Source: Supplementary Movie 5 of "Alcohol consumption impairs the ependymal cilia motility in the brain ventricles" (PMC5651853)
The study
The authors film living ependymal cilia, the motile cilia lining the brain ventricles, in fresh brain slices. They sort them into three types by beating frequency and beating angle, and test how ethanol affects them, either added to slices or given to live animals.

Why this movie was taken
It is the type II recording of the slice experiment. A thin sagittal brain slice from a wild-type C57BL/6 mouse was incubated in 0.25% ethanol in culture medium at 37 °C for 5 minutes, and cilia of the lateral ventricle were then filmed. Imaging is differential interference contrast with a 60x oil objective: greyscale, no fluorescent marker, one panel labelled "Type II". The legend states 200 frames per second (5 ms exposure), so the 200 frames span about 1 s. The printed clock (00:00 to what appears to be 03:19) has no unit, seems to count frames, and does not match that rate as minutes and seconds. No scale bar is visible in the frames shown.

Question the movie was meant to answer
How do type II lateral-ventricle cilia beat after exposure to ethanol?

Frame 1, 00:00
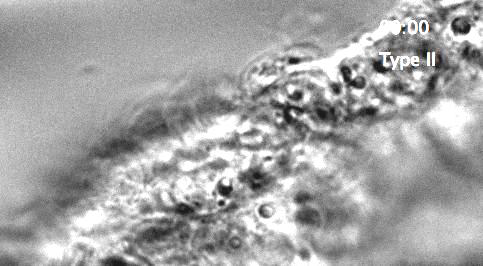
Ependymal cells line the wall of the lateral ventricle as a single epithelial layer and hold a dense brush of motile cilia out into the fluid, where in life they move cerebrospinal fluid along the surface. Here that brush is the soft, streaked fringe between the cell border and the smooth, open ventricle. Each cell carries a tuft of cilia. In each cilium, dynein motors burn ATP to slide microtubule doublets past one another, and the axoneme turns that sliding into a bend, with a power stroke and a recovery stroke. Frequency and angle together set how much fluid a tuft can move, and the authors use both to define type II.

The slice has already had five minutes in 0.25% ethanol, so the movie probes how these cilia beat under the drug; it contains no untreated baseline. In airway cilia, brief ethanol speeds beating through nitric oxide and cyclic nucleotide kinases (PMC3836567). Ependyma may not share this: in rat brain slices, 0.1 to 1% ethanol did not significantly change ciliary frequency (PMC3626944).

The cilia are still attached and mostly upright or leaning, with a few fine, curved shafts arching over a bulge in the wall. The blurred fringe suits moving cilia, but overlapping, out-of-focus shafts would look similar, so one frame cannot show beating. Round refractile bodies in the tissue are probably vesicles, droplets or cutting damage.

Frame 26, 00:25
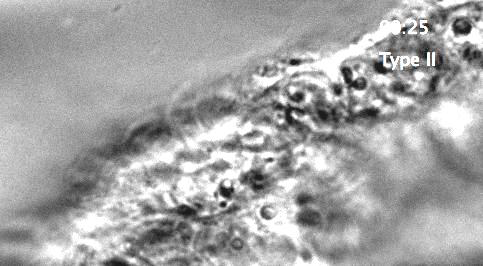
The ependymal cilia are beating, which settles what the first frame left open, and on the shoulder of the bulge the beat is regular. There, long curved shafts sweep over the bulge together at about 00:05, 00:15 and 00:25, one sweep every ten frames or so, or about 20 per second at the stated 200 frames per second. Between sweeps they lie low or out of sight, while the cells beneath keep their arrangement. The brush on the slope also changes outline and shading from frame to frame, without so clear a rhythm. Axonemal dynein therefore probably still has ATP to bend the cilia after five minutes in 0.25% ethanol; passive swaying in fluid would hardly give such a regular return.

The ventricular fluid streams along the slope toward the bulge. Small particles do so from 00:06 to 00:08, and blurred larger bodies cross in the same direction between 00:11 and 00:14. The shafts sweep the same way, so cilia may help to drive this stream, though bath flow could contribute. Nothing here separates an ethanol effect from normal type II beating.

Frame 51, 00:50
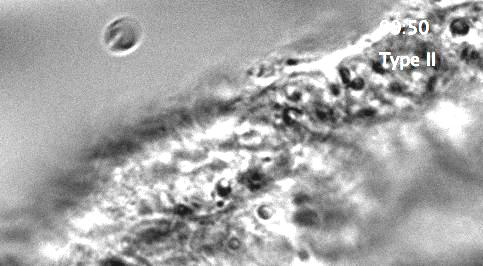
The ependymal cilia keep beating, and those on the bulge shoulder hold their rhythm, sweeping over it again at about 00:34 and 00:44, nine or ten frames apart. The brush on the slope rises into looser tufts and lies swept again by 00:50, with no such clear period. Such alternation fits repeated power and recovery strokes driven by dynein, with the cell bodies still anchored beneath. At the stated rate the shoulder cilia complete one beat in about 45 to 50 ms, or 20 to 22 per second, and every frame is smoothly part of that cycle, so no faster beat is hidden in it.

A sharply focused round body, probably a shed blood cell or a membrane bleb from the cut tissue, enters the ventricle at 00:49 and by 00:50 has moved about three of its own diameters along the slope toward the bulge. Smaller particles take the same course at 00:30 to 00:32 and 00:43 to 00:44, so this is directed flow and not just passage through the focal plane. Whether cilia or bath currents drive it is unproven. An ethanol effect still cannot be judged without an untreated comparison.

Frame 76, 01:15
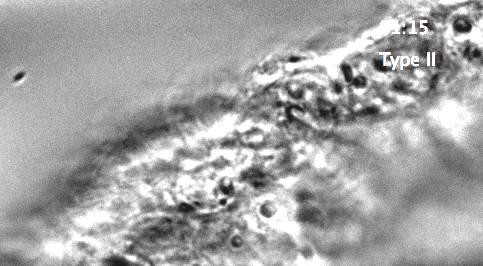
The ependymal cilia are still beating, with no sign of stalling or detachment. Those on the bulge shoulder sweep over it at about 00:53, 01:03 and 01:13, keeping to one beat every ten frames, about 50 ms at the stated rate. On the slope, the brush passes from a low, swept band into looser, raised shafts about halfway through the interval, spreads into a broader fringe, then gathers again into a compact arc by 01:15. Short stripes near the cell border probably mark the stiffer proximal shafts, while the outer parts blur and re-form as they bend. The tissue also rocks slightly as a whole, so ciliary motion has to be judged relative to the cells.

The round body leaves past the bulge by 00:51 to 00:52, and a second, out-of-focus body follows the same course from 00:55 to 00:57, so both are carried by the stream. If the round body is the size of a red cell, three diameters per frame would mean millimetres per second at the stated rate. That is very fast for ependymal flow, so bath flow may contribute or the frames may be spaced more widely than stated. A smaller elongated particle appears at 01:15.

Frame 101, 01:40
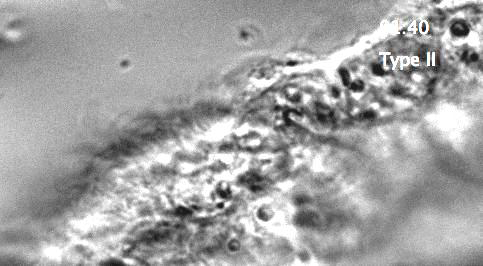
The ependymal cilia go on cycling through the same states, with no visible fading of the stroke over this further eighth of a second. Those on the bulge shoulder sweep over it at about 01:22, 01:31 and 01:40, again nine or ten frames apart. On the slope, the compact arc of 01:15 breaks into raised, separate wisps within about 40 ms, closes into a smooth band again, and is looser and more textured by 01:40. At the most broken moment, neighbouring stretches of the brush differ in height and density, so the tufts are probably not all at the same stroke phase. Elsewhere, fluid coupling can organise such differences into metachronal waves, but no travelling wave can be followed along this slope. Proximal shafts stay rooted at the cell border, so bending, rather than the slight rocking of the slice, accounts for the changing outline.

Three particles lie in the ventricle at 01:40, with different sharpness and so probably at different depths. At least two can be followed from 01:39, and both have moved up the slope toward the bulge. The stream therefore continues in the direction of the ciliary sweep, though this alone does not prove that cilia drive it.

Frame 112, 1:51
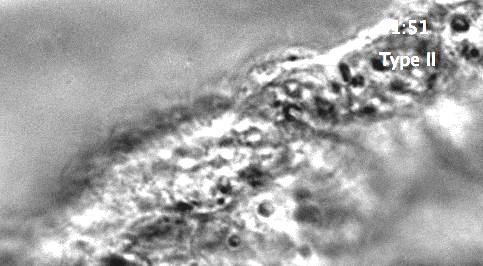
The ependymal cilia on the bulge shoulder complete one full beat in this short stretch, about 55 ms at the stated rate. Their fine shafts arch over the wall at 01:40, clear from that space by 01:46 to 01:47, and arch over it again at 01:49 to 01:50. Every frame between shows one smooth withdrawal and return, so no extra cycle is hidden, and the nine or ten frames correspond to 20 to 22 beats per second if the stated rate holds. Rat ependymal cilia at 37 °C average about 36 (PMC3555703), but species, temperature and site differ. Along the neighbouring slope, the brush breaks into ragged, raised tips near 01:44 and gathers into a smooth band by 01:47. Both fit dynein bending the axonemes back and forth.

A sharp particle just above the brush at 01:44 is carried along the slope to the bulge by 01:45 and is lost soon after, so flow explains its disappearance. The slice still rocks slightly, but its cells move together while the cilia change shape. Beating persists in ethanol; whether it is altered remains open.

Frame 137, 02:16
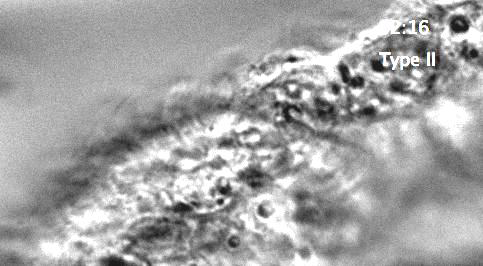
The ependymal cilia keep up a regular stroke, most clearly on the shoulder of the bulge. Fine shafts still arch over it at 01:51, are drawn in at 01:55, arch again at about 01:59, withdraw by 02:04 and return at 02:08. One beat takes nine or ten frames, about 45 to 50 ms, or 20 to 22 per second, the same as before. The shafts come into view on the slope side of the bulge and travel over it within about four frames. For the rest of the cycle they are low or out of sight. That visible sweep is probably the power stroke, and the hidden part the recovery.

Along the slope, the brush is compact at 01:59 but ragged, with raised tips, at 02:04 and 02:16. Cilia beyond the bulge show curved shafts from 01:59 and are fainter by 02:16, so beating extends to that stretch too, perhaps as shafts swing through the focal plane. Particles at 02:06 to 02:07 and 02:11 to 02:13 move along the slope toward the bulge, in the direction of the sweep. Dynein-driven bending thus persists in ethanol, with no sign of fading.

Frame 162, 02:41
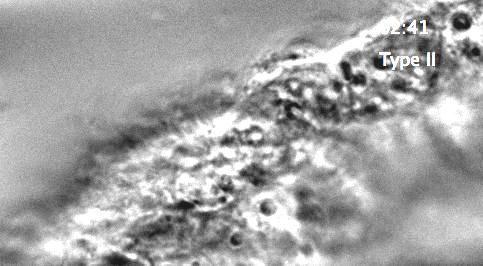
The ependymal cilia keep cycling, and neighbouring tufts still do not move as one sheet. Along the slope, the brush gathers from ragged tips at 02:16 into a compact band at 02:20, loosens into separate raised shafts by 02:24, lies lower by 02:28 and is again a fairly compact band by 02:37 to 02:41. Each change takes about 20 ms or less, as expected of dynein-driven bending. Long curved shafts around and beyond the bulge are clear at 02:28.

The slope changes do not follow the shoulder's rhythm, but the shoulder itself does: its shafts sweep over at about 02:18, 02:28 and 02:38, one beat per ten frames. The two stretches therefore differ in timing, which may mean separate rates and not only separate phases of one beat.

The cells shift slightly together, but their refractile bodies keep the same arrangement, so there is no sign of acute swelling or new blebbing. A particle runs along the slope toward the bulge at 02:26 to 02:28, so the stream continues. Beating has now lasted about 0.8 s of recording in ethanol without visible fading.

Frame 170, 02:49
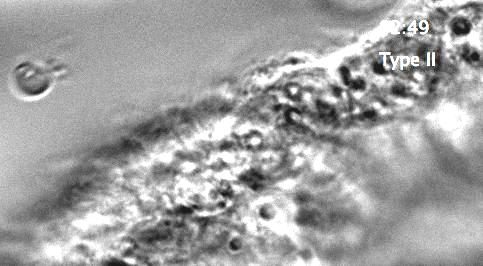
The ventricular fluid continues to run along the ependymal slope toward the bulge and beyond, and here it is followed over several frames. A small dark particle advances by similar steps from 02:44 to 02:46, and a larger, out-of-focus body takes much the same course from 02:45 to 02:48, slowing as it passes the bulge. The cilia keep beating: the shoulder shafts sweep over the bulge at about 02:47 and 02:48, in the direction of the stream, and the fringe is more swept by 02:49. They may therefore help to drive it. The particle, however, covers about four times the distance per frame that the shoulder shafts do in their sweep, so bath flow or more active cilia out of view probably contribute.

If the sharp round body at 02:49, probably a cell or bleb with small attachments, is red-cell sized, the dark particle would move at millimetres per second, fast for ependymal flow. It should also smear during a 5 ms exposure, yet looks compact. Either the exposure was much shorter than the frame step, or frames are more than 5 ms apart; beats counted per frame hold in both cases, but rates per second depend on the stated timing.

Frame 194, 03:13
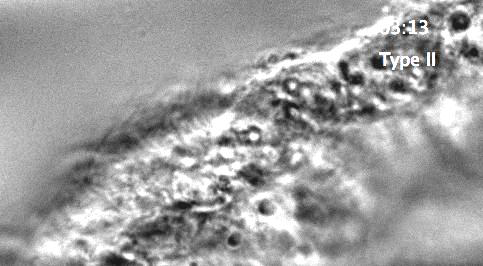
The ependymal cilia are still beating near the end of the recording, with shafts lifting and sweeping back as widely as before. On the bulge shoulder they arch over at about 02:57 and 03:06, the usual nine or ten frames apart. On the slope, the brush is a compact band again by 03:01, and by 03:13 it carries a broad, hairy fringe with curved tips at its lower end. Cilia low on the slope have their own, slower rhythm: counted from the start, their shafts stand out about once every 20 frames, near 10 per second at the stated rate and less evenly than on the shoulder. Tufts along this wall therefore differ in rate as well as posture.

The round body moves along the slope from 02:49 to 02:50 and leaves at the edge of the view by 02:51 to 02:52, carried by the stream. The cells shift slightly together without new swelling or blebbing.

Dynein-driven bending therefore persists after brief ethanol exposure. Whether its frequency or angle is altered needs a secure frame rate and untreated type II cilia.

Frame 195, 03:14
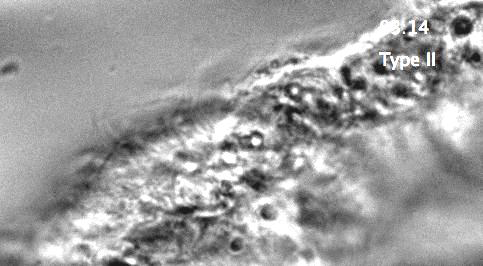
The ependymal cilia on the bulge begin another sweep within a single frame step. Long curved shafts now arch over the bulge and its near shoulder, where they were barely visible at 03:13. This comes nine frames after the matching stage of the previous beat, and because one sweep lasts only about four frames, a large change in one step is expected. Along the slope, the broad fringe has gathered closer to the wall, with a few fine tips still raised, and the curved tips at its lower end are no longer distinct. This probably reflects dynein bending tufts that keep different times, though shafts entering focus could add to it.

The tissue also shifts as one block, toward its own interior, with its refractile bodies keeping their spacing. That points to movement of the slice or stage, not cell contraction, and it is smaller than the reach of the newly visible shafts.

A compact dark particle has appeared in the open ventricle. None of this shows a specific ethanol effect.

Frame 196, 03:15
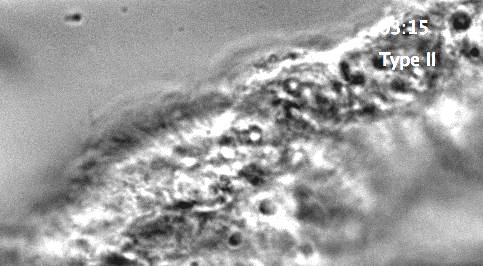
The ependymal cilia recast their outline again within one frame step as the bulge shafts continue their sweep. Those over the bulge have gone from streaky to a rounded, hooked outline, and the ragged tips on the upper slope have gathered into a smooth arch of long, bent shafts, so two neighbouring stretches briefly carry similar curves. Dynein-driven bending explains this best, since the tissue itself only shifts back toward the ventricle as a block, undoing the kind of slice movement seen in the previous step.

The fluid still runs along the slope toward the bulge: the dark particle advances about five of its own lengths that way, and a fainter speck seems to take a similar step. One step alone cannot prove identity, but the direction matches the many particles followed before it and the direction of the shafts' sweep. It cannot separate ciliary from bath flow. Both stay compact where a full 5 ms exposure should smear them, so the exposure was probably shorter than the frame step, or the step longer than stated. Beating persists in ethanol; its effect cannot be judged here.

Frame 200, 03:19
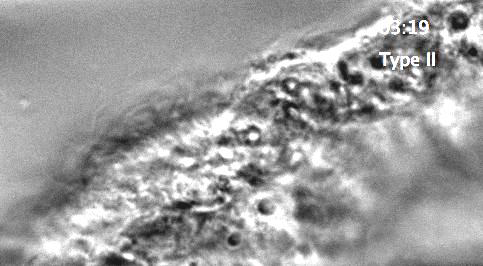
The ependymal cilia end the recording in mid-beat, with tufts on the slope and the bulge moving out of step. The shafts over the bulge finish their sweep at 03:16 to 03:17 and sink from hooked arcs to a low, swept band. On the slope, the arched brush instead settles close to the wall by 03:17, then reopens into a broad fringe of raised, curved shafts by 03:19. This fits dynein bending tufts on different timing, while the cells beneath shift only slightly, as a block.

This is the twenty-first sweep of the shoulder cilia, and the spacing has averaged 9.6 frames with little scatter, so they beat about 21 times per second at the stated rate, with no loss of strength across the recording. The slope fringe was similarly broad at 03:13, but with no steady period there, six frames cannot be taken as one beat.

The dark particle is gone one frame after 03:15, as continued flow along the slope could explain. Type II cilia thus keep beating throughout after ethanol; any change in frequency or angle needs untreated cilia for comparison.

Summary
Ependymal cells anchor tufts of motile cilia at the lateral ventricle wall. Dynein slides microtubule doublets inside each cilium, and the axoneme turns this sliding into bending; in life, the strokes move cerebrospinal fluid. From 00:00 to 03:19, about one second at the stated rate, the brush beats over cells that shift only slightly, as a block. Long shafts on the shoulder of the bulge sweep over it 21 times, from 00:05 to 03:17, once every nine or ten frames and with steady strength. Each visible sweep takes about four frames, probably the power stroke. Cilia low on the slope keep a slower, less even rhythm of about one cycle per 20 frames, and the brush between shows no clear period. From 00:06 onward, particles and cell-sized bodies stream along the slope toward the bulge, the direction of the shafts' sweep. I see no stalling or ciliary shedding, so the cilia probably retain usable ATP.

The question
The movie answers partly: type II cilia keep beating after five minutes in 0.25% ethanol, at about 21 beats per second on the bulge shoulder and about 10 low on the slope, if 200 frames per second is right. Both fall below the 30 to 60 per second by which the authors define type II, which fits the decrease their legend reports. Rat ependymal cilia averaged about 36 per second at 37 °C and 28 at 30 °C (PMC3555703), so cooling, damage or a naturally slow patch could also lower the rate. The same cilia were not filmed before ethanol, and the authors' untreated type II recording gives no ciliary rhythm clear of slice vibration, so slowing by ethanol is not shown here. In rat slices, others found no significant effect of 0.1 to 1% ethanol (PMC3626944). I could not measure beating angle.

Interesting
First, stretches of one wall beat at different rates, about 21 and 10 per second. This argues against one metachronal wave joining them; local differences in health, load or cell state could explain it. I am confident of the difference, not its cause. Kymographs along the wall before and after ethanol, with basal-body polarity staining, would test it.

Second, the stream runs in the direction of the shafts' sweep, so cilia may drive it. Particles, however, cover about four times the distance per frame that the shafts do, so bath flow or cilia out of view probably contribute. I am confident of direction and unsure of the driver. Tracking beads with bath flow stopped, with cilia active and then arrested by a dynein inhibitor, would separate them.

Third, the rounded outline over the bulge at 00:00 looks flatter by 03:13, and a body in the slope tissue becomes bright-centred. Several other bodies change gradually over the same period, so slow focus drift is likeliest; a relaxing apical protrusion is possible. Confidence in a real shape change is low. Repeated z-stacks with a membrane dye, with and without ethanol, would test it.

